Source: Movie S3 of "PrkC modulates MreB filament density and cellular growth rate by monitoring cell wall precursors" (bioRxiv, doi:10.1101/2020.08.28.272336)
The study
The authors film fluorescently tagged proteins of the Rod complex, a membrane-associated machinery that builds the cell wall of this rod-shaped bacterium, and measure single-cell growth under different nutrient conditions, to ask how wall synthesis is linked to growth.

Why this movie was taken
It shows one Rod complex component, MreC, in live cells in different media. Cells express MreC-mNeonGreen from the native locus (strain bYS170); the fluorescence, shown in grey, reports MreC. There are five panels side by side, labelled by medium: LB, CH (casein hydrolysate, a rich medium), Glucose, Glycerol and Maltose (the last three are presumably S750 minimal medium with that carbon source). Imaging is by TIRF, which mainly lights up the cell surface next to the coverslip; 1 s exposures at 1 s intervals, 200 frames in the file, no clock printed. Growth was at 37 °C. Scale bar 1 µm.

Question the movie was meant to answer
How is MreC distributed and how does it move in cells grown in each medium, and does this differ between media?

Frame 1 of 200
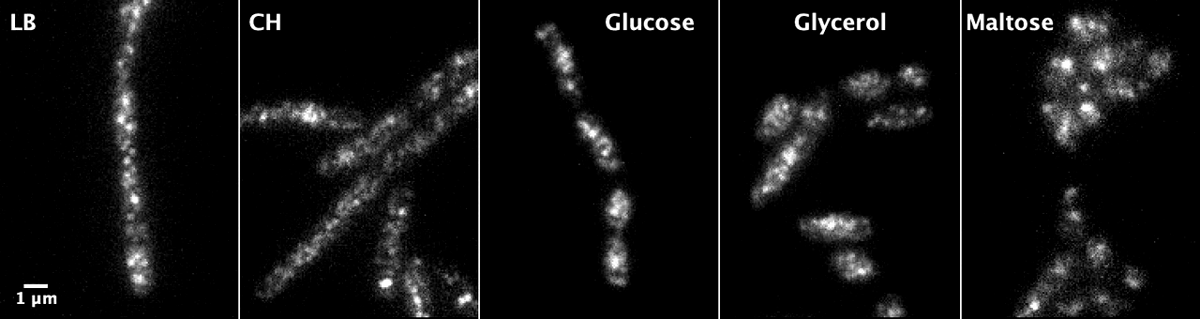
MreC is a membrane protein of the Rod complex, in which MreB filaments lie along the inner membrane and work with RodA, a glycosyltransferase, and PBP2A or PbpH, transpeptidases that crosslink the new glycan strands. From other work, active complexes travel around the cell's circumference, roughly perpendicular to its long axis, at tens of nanometres per second. Synthesis itself drives this motion, so a directionally moving MreC spot reports a working complex, while MreC outside one should diffuse in the membrane. The experiment asks whether nutrients change how many complexes are working, how fast they move, or both.

At this first instant, MreC already forms discrete puncta in every medium, over a dimmer haze that probably combines diffusing molecules with unresolved complexes. In LB and CH, long rods or unseparated chains carry many puncta along their sidewalls, with no single preferred site. Glucose and glycerol cells are mostly shorter, as expected for slower growth, yet still hold several puncta each. The small, crowded maltose cells show one or a few bright foci within diffuse signal, which suggests fewer assembled complexes, although poorer contact with the coverslip or different contrast scaling could contribute. One frame cannot separate moving complexes from stationary or diffusing ones.

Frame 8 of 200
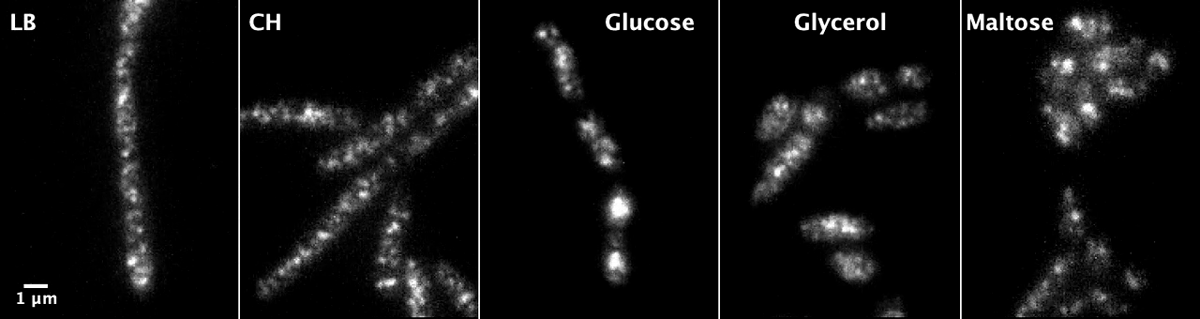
MreC complexes are redistributing along the cell surface within seconds, while cell outlines barely change. Seven seconds is far too short for visible growth. In LB and CH, bright puncta fade at some sidewall positions and appear at others, and several CH spots can be followed for a few seconds. At tens of nanometres per second, a working complex would cover a few tenths of a micrometre, a good part of the cell's width, so circumferential travel into and out of the illuminated strip could explain this turnover; diffusion and blinking could contribute. The brightest CH focus, near one cell's end, dims and spreads across the cell's width, perhaps a cluster dispersing around the circumference.

One glucose cell brightens strongly within a few seconds. That is too fast for new MreC synthesis, so MreC gathering there or the cell settling closer to the coverslip is likelier. Several maltose foci largely hold their places, hinting at less directional motion, but this interval cannot establish a difference between media.

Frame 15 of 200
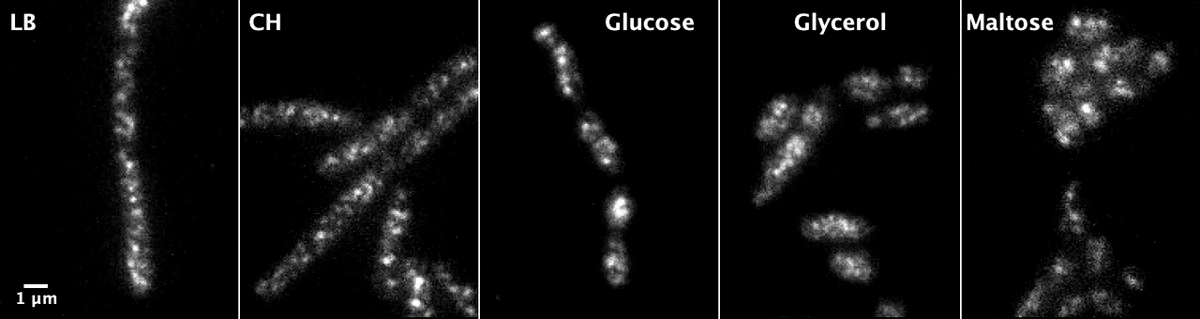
Some MreC complexes in CH now look as if they are being carried around the cell by wall synthesis. In one short cell a sidewall punctum holds still for about 3 s, then shifts across the cell's width by roughly 0.2 µm while brightening. In the long rod beside it, another drifts steadily a similar distance, partly sideways, at about 30 nm/s. That suits a complex inserting glycan strands, whereas free MreC should wander and blur. A third punctum in that rod barely moves, and several near its end fade into haze, so directional travel coexists with slow or stalled complexes and with loss by disassembly or movement out of the illuminated strip.

In glucose, the cell that had brightened dims again and separates into distinct foci, further evidence against new synthesis and for regrouping or a shift in coverslip contact. Several maltose foci still largely keep their places, extending the earlier hint of less motion, but these tracks are too short to compare media.

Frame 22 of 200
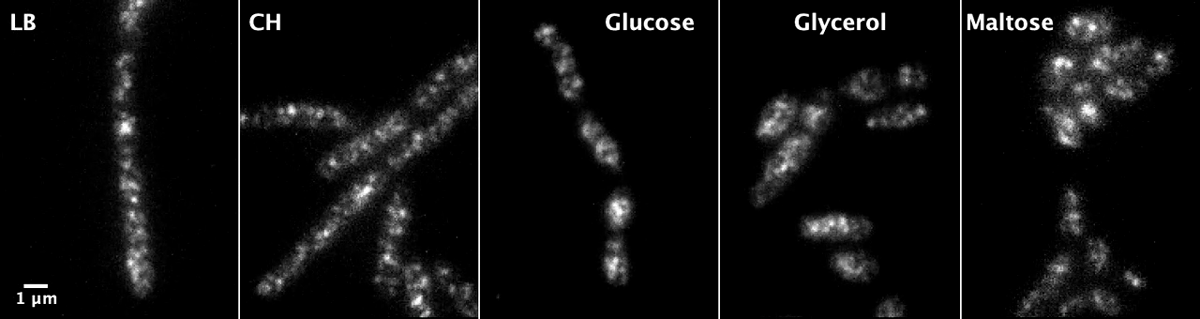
MreC complexes in glycerol are regrouping within seconds, as expected if some travel around the cell while others assemble, pause or let go. In one short rod, a broad bright patch on one side of midcell condenses to a focus by about 4 s, and by 7 s the cell carries several separate foci, including a stronger one toward the opposite end. In the elongated cell, bright foci blur into haze, then a compact spot returns near midcell. A neighbour loses signal at one end as the other brightens. Because one cell gains signal where another loses it, bleaching alone cannot explain this, although slight tilting against the coverslip could.

In LB, one sidewall focus brightens and then stays put for about 3 s, and a similar patch brightens in a CH rod. Complexes converging there or stalling is likelier than new MreC synthesis. Several maltose foci again persist nearly in place, but glycerol shows slower-growth medium does not simply mean static MreC.

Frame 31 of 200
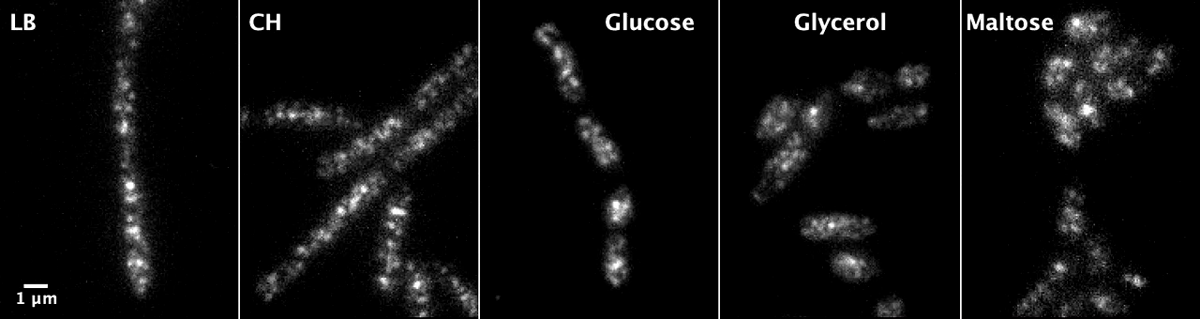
MreC in CH seems to gather into a band lying around the cell's circumference, the orientation expected of complexes working along MreB filaments. In the short rod, a punctum near one sidewall is joined by signal beside it within about 3 s. Over 9 s the patch brightens and its centre shifts roughly 0.2 µm across the width, about 25 nm/s, ending as a compact bar perpendicular to the long axis. Directional travel fits, but a second complex arriving alongside could produce the same shift. Nearby in the long rod, the broad patch resolves into separate foci, while a sidewall punctum holds its place for about 7 s and then spreads, so complexes there are probably pausing and dispersing.

LB now shows both behaviours. The focus noted earlier stays within about 0.15 µm, and another farther along holds too, but one beside the latter crosses about 0.2 µm of the width in 9 s (roughly 25 nm/s) with almost no axial movement, so wall synthesis is probably driving complexes there as well. One bright maltose focus also persists, so short-term immobility is not unique to maltose.

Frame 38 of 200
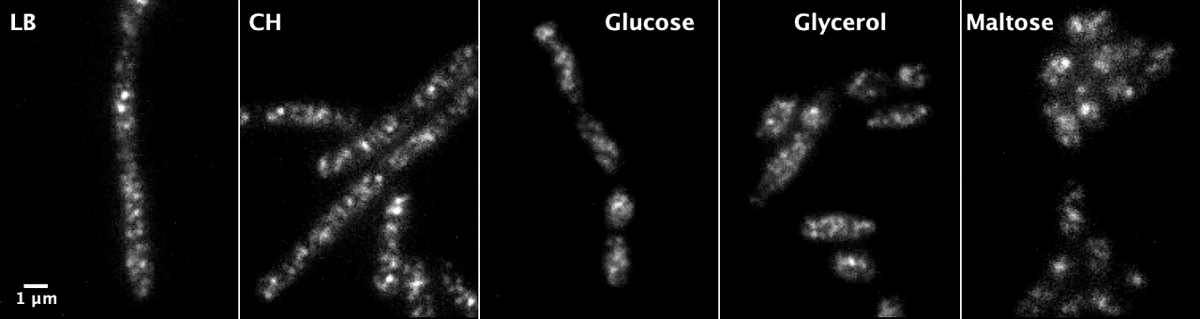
MreC in the CH short rod is leaving its compact transverse band, while complexes elsewhere keep moving around the cell. The bar holds its place for about 2 s, then shortens across the cell width while a second focus appears roughly 0.4 µm nearer the cell end. The main patch's centre barely shifts over 7 s, so several complexes probably met there; oppositely moving complexes crossing on neighbouring paths would leave the centre in place just as stalled ones would. Near the rod's other end, two foci go opposite ways across the width, one about 0.2 µm and the other 0.15 µm in 7 s, so complexes there are probably still working.

In the upper CH rod, broad midcell signal condenses into one focus that then lasts about 3 s, and patches stretched across the width form near its end, suggesting complexes entering or assembling there. In the long rod, a focus appears at one end and stays put for about 3 s as a sidewall punctum dims.

In LB, one of the lower foci slides about 0.3 µm across the width in 7 s, roughly 40 nm/s, toward a sidewall, so travel out of the illuminated strip as well as bleaching empties that region. Several maltose foci persist nearly in place.

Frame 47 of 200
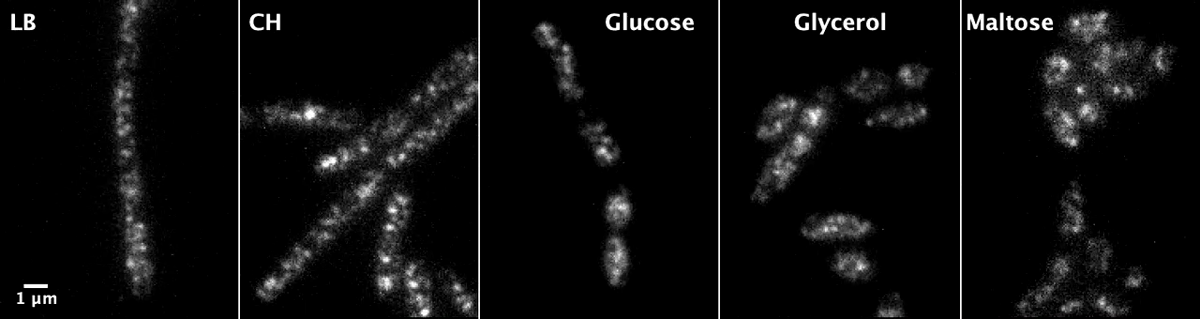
Wall synthesis is probably still carrying MreC around the CH cells, although single foci can look still. In the short rod the band narrows to a compact focus as its brightest part drifts about 0.2 µm toward one sidewall in 9 s (roughly 20 nm/s), the heading it had when the band was forming, so complexes seem to have travelled on through the meeting point. In the long rod, two widely separated foci cross nearly 0.3 µm each in opposite directions, at about 30 nm/s. A focus just below the short rod's band holds its place to within about 0.1 µm for 9 s. It may be paused, but it lies close to the sidewall, where a complex following the curved surface would move mostly away from the coverslip. Toward the rod's other end, one bright focus gives way to two lying side by side across the width, by separating or because a second complex arrives.

In the leftmost CH rod, a focus brightens while creeping about 0.2 µm across in 10 s. The upper rod's end brightens abruptly within the last 2 s, too fast for new synthesis, so MreC probably gathers there. LB's bright upper foci dissolve within about 5 s, while a focus at one end of glycerol's elongated cell persists, so long-lived foci are not particular to maltose.

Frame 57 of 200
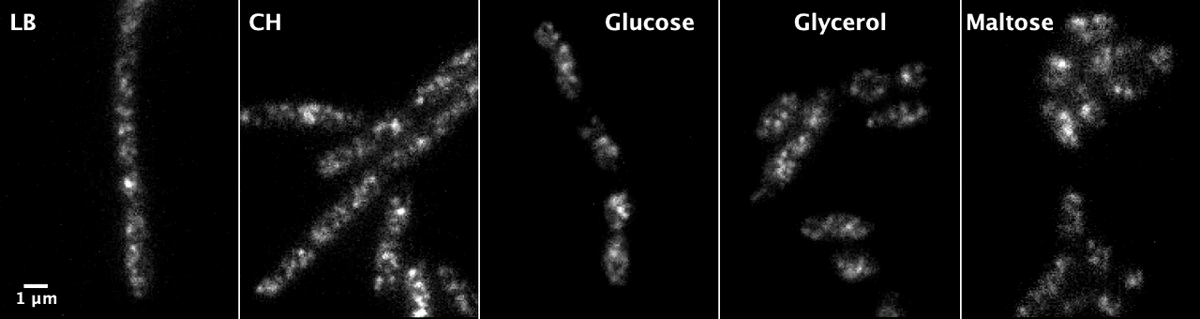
MreC in the CH short rod now gives the clearest sign yet of complexes driven around the cell by wall synthesis. Two foci near one end leave the same sidewall and travel the same way across the width. The one nearer the end covers about 0.25 µm in 6 s, roughly 40 nm/s, with almost no movement along the axis, then meets a focus coming from the other side, and the merged spot brightens. Its neighbour moves alongside for about 5 s, drifting slightly toward it, then slows and dims. A focus farther along the rod stays within about 0.15 µm throughout, so the cell is not simply shifting. Diffusing MreC should not hold one heading this long, so the travelling foci are probably inserting glycan strands while the fixed one is stalled or idle.

The upper CH rod's bright end fades over the interval, so that gathering was transient. In LB, the lower focus that brightens also moves, about 0.2 µm across the width in the last 5 to 7 s (roughly 35 nm/s), and a glucose focus creeps about 0.1 µm the same way in 8 s. A maltose focus brightens and stays nearly in place for about 5 s, and another LB focus barely moves, so rich medium holds stationary complexes beside travelling ones.

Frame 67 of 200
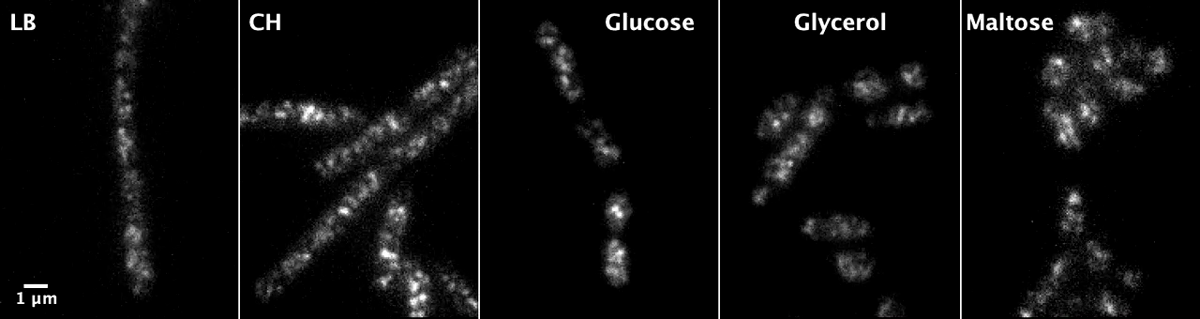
MreC in CH now includes a steadily travelling complex, probably inserting glycan as it goes, alongside others that hold position. Near the free end of the long rod, a punctum crosses from one side toward the other, always on the same heading, covering about 0.25 µm in 10 s (roughly 25 nm/s) with little movement along the axis. It dims near the far edge, as expected if it is leaving the illuminated strip.

Farther along that rod, MreC gathers within about 4 s into a short transverse bar that then stays put. In the short rod, the bright merged focus drifts about 0.15 µm across in 8 s, then stretches and breaks into dimmer spots; another spreads into a lasting bar whose centre drifts about 0.2 µm the opposite way. Several complexes on neighbouring circumferential paths, or MreC spread along a filament, could make such bars. A bright focus in the upper rod barely moves before dimming.

LB's bright lower focus crosses about 0.35 µm in 10 s (roughly 35 nm/s) with almost no axial shift, dimming sharply on the way to the far sidewall, so complexes in LB make circumferential runs like those in CH. One bright maltose focus fades, so such foci are not permanent there.

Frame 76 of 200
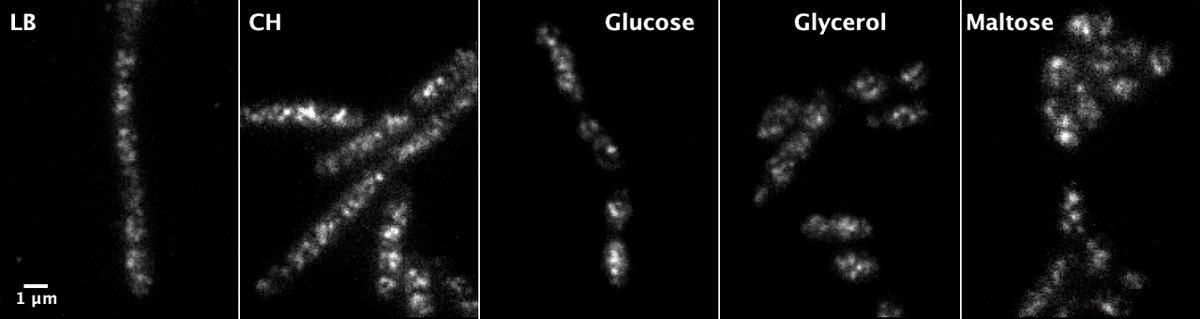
MreC in the CH short rod is being concentrated into a new site, probably as complexes meet. Two foci about 0.5 µm apart across the cell's width hold fairly steady for 3 s, then signal closes between them, leaving one bright patch after another 3 s. Oppositely directed complexes on neighbouring circumferential paths could do this, though assembly between the foci would look alike. The lasting bar below moves on as it dims: its brightest part crosses about 0.3 µm in 9 s, roughly 30 nm/s, with almost no axial shift, so it is probably several working complexes, or MreC spread along one travelling filament, rather than a stalled assembly.

In the long rod, a focus narrows from a short streak and shifts about 0.2 µm, first slowly, then faster, with about half as much movement along the axis as across it; this fits circumferential synthesis only loosely, and shifting membership of a cluster could explain it. The bright focus farther along dims nearly in place.

The leftmost rod's cluster breaks up while a slanted bar forms farther along and lasts about 3 s. An LB focus crosses about 0.3 µm on one heading in 7 s (roughly 45 nm/s). In glucose, a focus emerges and persists near one end of a cell, so brief local gathering is not confined to rich medium.

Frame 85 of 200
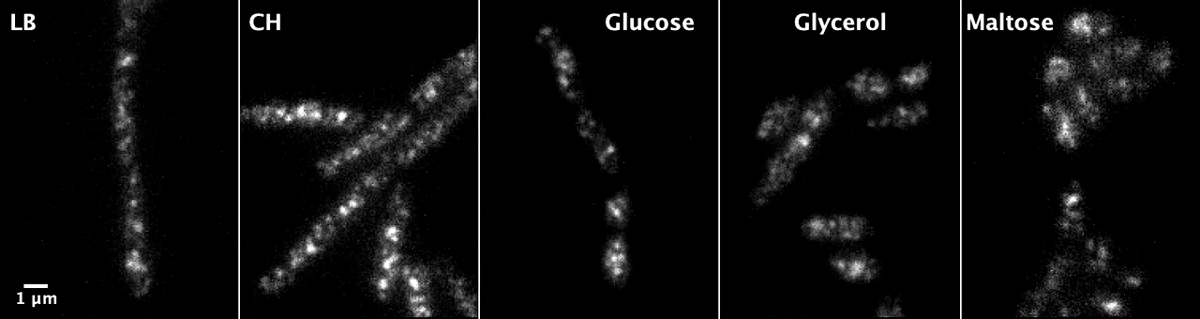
MreC complexes in CH are crossing paths and, in one case, starting, stopping and turning. In the long rod, one of two neighbouring foci slides about 0.2 µm across the cell's width in 6 s (roughly 30 nm/s) with little movement along the axis, then stops near midwidth as the pair brightens, while its neighbour creeps about 0.1 µm the same way. In the short rod, a lower focus shifts about 0.25 µm across the width in 9 s, quickly at first and then slowly. Both suit glycan insertion at uneven speed, though such small steps could also reflect changing cluster membership.

The patch formed by merging foci in the short rod keeps its centre within about 0.15 µm for 9 s, but just below it signal that came from one sidewall keeps heading toward the other. Complexes therefore probably pass one another on neighbouring paths, and the patch looks fixed because they are crossing. Elsewhere in the long rod, the bright focus dims within about 4 s, while another gathers farther along and persists.

In glycerol, one cell's broad patches resolve into several transverse bars, consistent with complexes lying along circumferential filaments in slower-growth medium too. The upper maltose foci largely hold position.

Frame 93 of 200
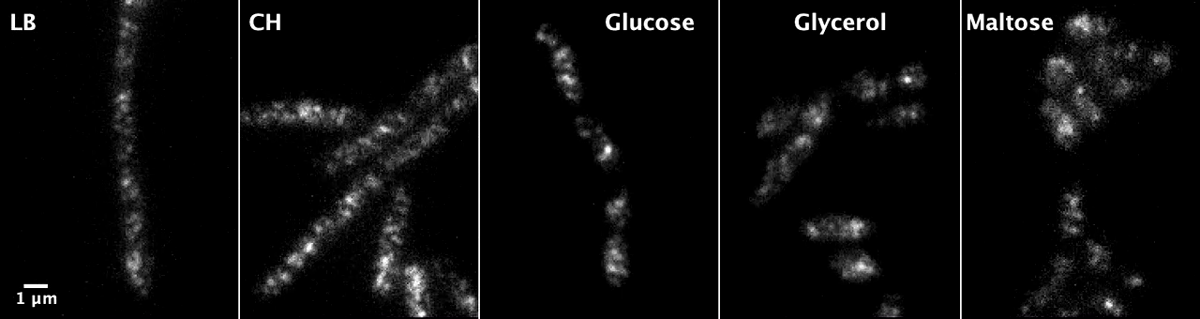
MreC complexes in CH seem to be driven around the cell in both directions, as expected if each complex follows its own synthesis path. In the long rod, the neighbouring foci that had paused slide past each other: over 8 s each moves about 0.2 µm across the width, in opposite directions, at roughly 25 nm/s with little axial movement. One of them is retracing the way it came a few seconds ago, so it has probably reversed, as single MreB filaments often do (PMC11208587). A sidewall focus farther toward the free end stays within about 0.1 µm, so the cell is not rolling. Opposed glycan insertion explains this better than diffusion, although overlapping spots could exaggerate it.

In the short rod, the merged patch breaks within about 4 s into dimmer spots, one of which moves about 0.15 µm toward a sidewall, so complexes are leaving the meeting point.

An LB focus likewise crosses about 0.25 µm in 8 s (roughly 35 nm/s) with little axial shift. In glucose, MreC gathers over a few seconds into one bright focus near a cell end. In maltose, one cell's bright focus fades, leaving stacked transverse spots, hinting at circumferential complexes there too.

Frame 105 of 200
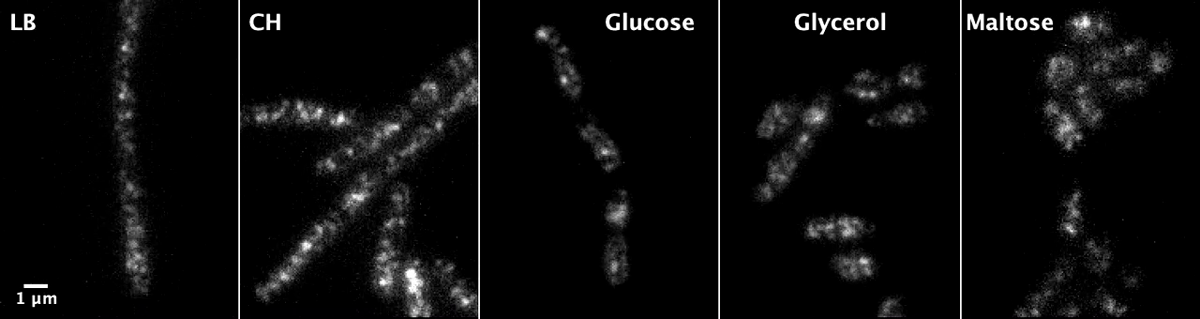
MreC complexes in CH keep travelling around the cell, and the last note's opposed pair ends at the sidewalls rather than stalling. In the long rod, one of the two neighbouring foci reaches one side of the illuminated strip and fades by about 7 s; the other continues roughly 0.1 µm to the opposite side and lingers there. Between them a new focus crosses about 0.25 µm in 6 s (roughly 40 nm/s) toward the second, and together they make a bright oblique bar. Elsewhere, foci in the leftmost rod, the upper rod and the cell beyond the long rod each cross about 0.25 to 0.3 µm on one heading in 5 to 10 s. The long-rod focus nearer the free end creeps only about 0.1 µm in 12 s, but beside the sidewall, so it may be rounding the cell or turning rather than idle.

In the rod adjacent to the short one, MreC gathers into a focus that lasts about 4 s, then resolves into two spots side by side across the width, by separation or a new arrival. Foci farther down that rod dissolve in about 4 s.

Glucose's bright focus creeps about 0.15 µm across the width as it disperses, and a maltose focus also fades, while an LB focus flickers in place.

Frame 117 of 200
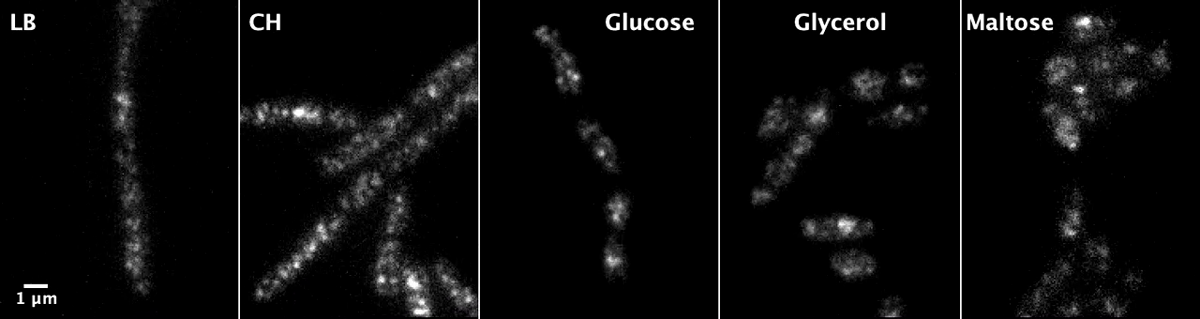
MreC complexes that met near the lower end of the CH short rod now part in opposite directions around its circumference. One bright focus holds position to within about 0.1 µm for roughly 6 s, then widens across the cell. By about 10 s it is two spots, which end about 0.5 µm apart across the width with little axial shift. Two complexes released from a stall, or crossing on neighbouring paths while inserting glycan in opposite directions, fit this, at roughly 40 nm/s each, though a new arrival beside a fading focus would look similar.

In the long rod, a sidewall focus moves about 0.2 µm back across the width in 12 s. The bright oblique bar breaks up within 2 to 4 s, and spots from it then separate by about 0.2 µm each toward opposite sides at 20 to 25 nm/s, so its members were probably complexes meeting in passing.

Glycerol's transverse bars give way to one brighter focus. LB gains a focus lasting about 4 s, and another LB focus crosses about 0.2 µm in 7 s (roughly 30 nm/s). A maltose focus emerges within about 2 s, so MreC assembles or converges there too, rather than simply staying fixed.

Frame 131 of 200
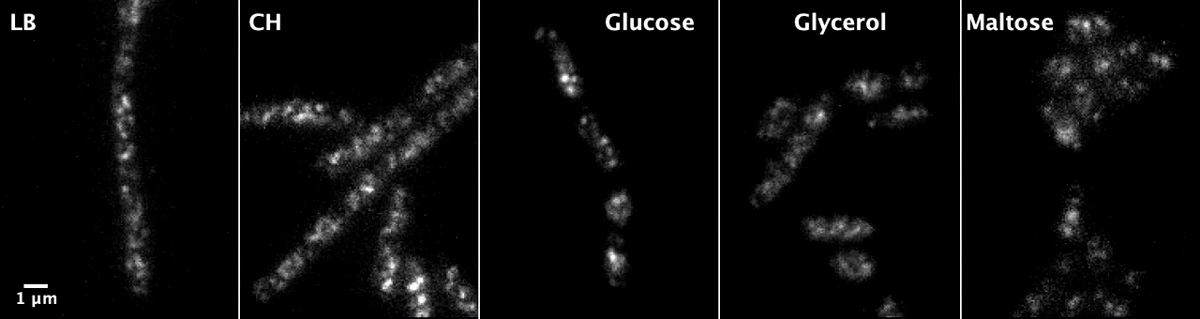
Wall synthesis is probably moving MreC across the cell's width in CH, LB and glucose at once. In the CH short rod, a focus near the lower end crosses almost 0.4 µm in 14 s (roughly 27 nm/s). In the long rod, one of two adjacent foci moves about 0.35 µm (25 nm/s) as its neighbour fades or joins it by about 9 s, ending as a short bright bar. Near the upper rod's end, by contrast, MreC gathers within 2 s into a focus that stays within about 0.2 µm for the next 12 s, probably stalled or idle. The leftmost rod's brightest focus breaks up within 5 s into spots spread along and across the cell.

In LB, two foci only about 0.3 µm apart along the rod cross in opposite directions, 0.3 to 0.4 µm in 8 to 10 s (35 to 40 nm/s), while another stays within 0.1 µm, so the cell is not rolling.

In one glucose cell, two foci emerge within about 5 s and brighten near its end; both then drift across the width the same way, about 0.25 µm at nearly 20 nm/s. Glycerol's bright focus gives way to several spots spaced along the cell. Maltose's newly emerged focus disappears within about 5 s, while one in an isolated cell persists.

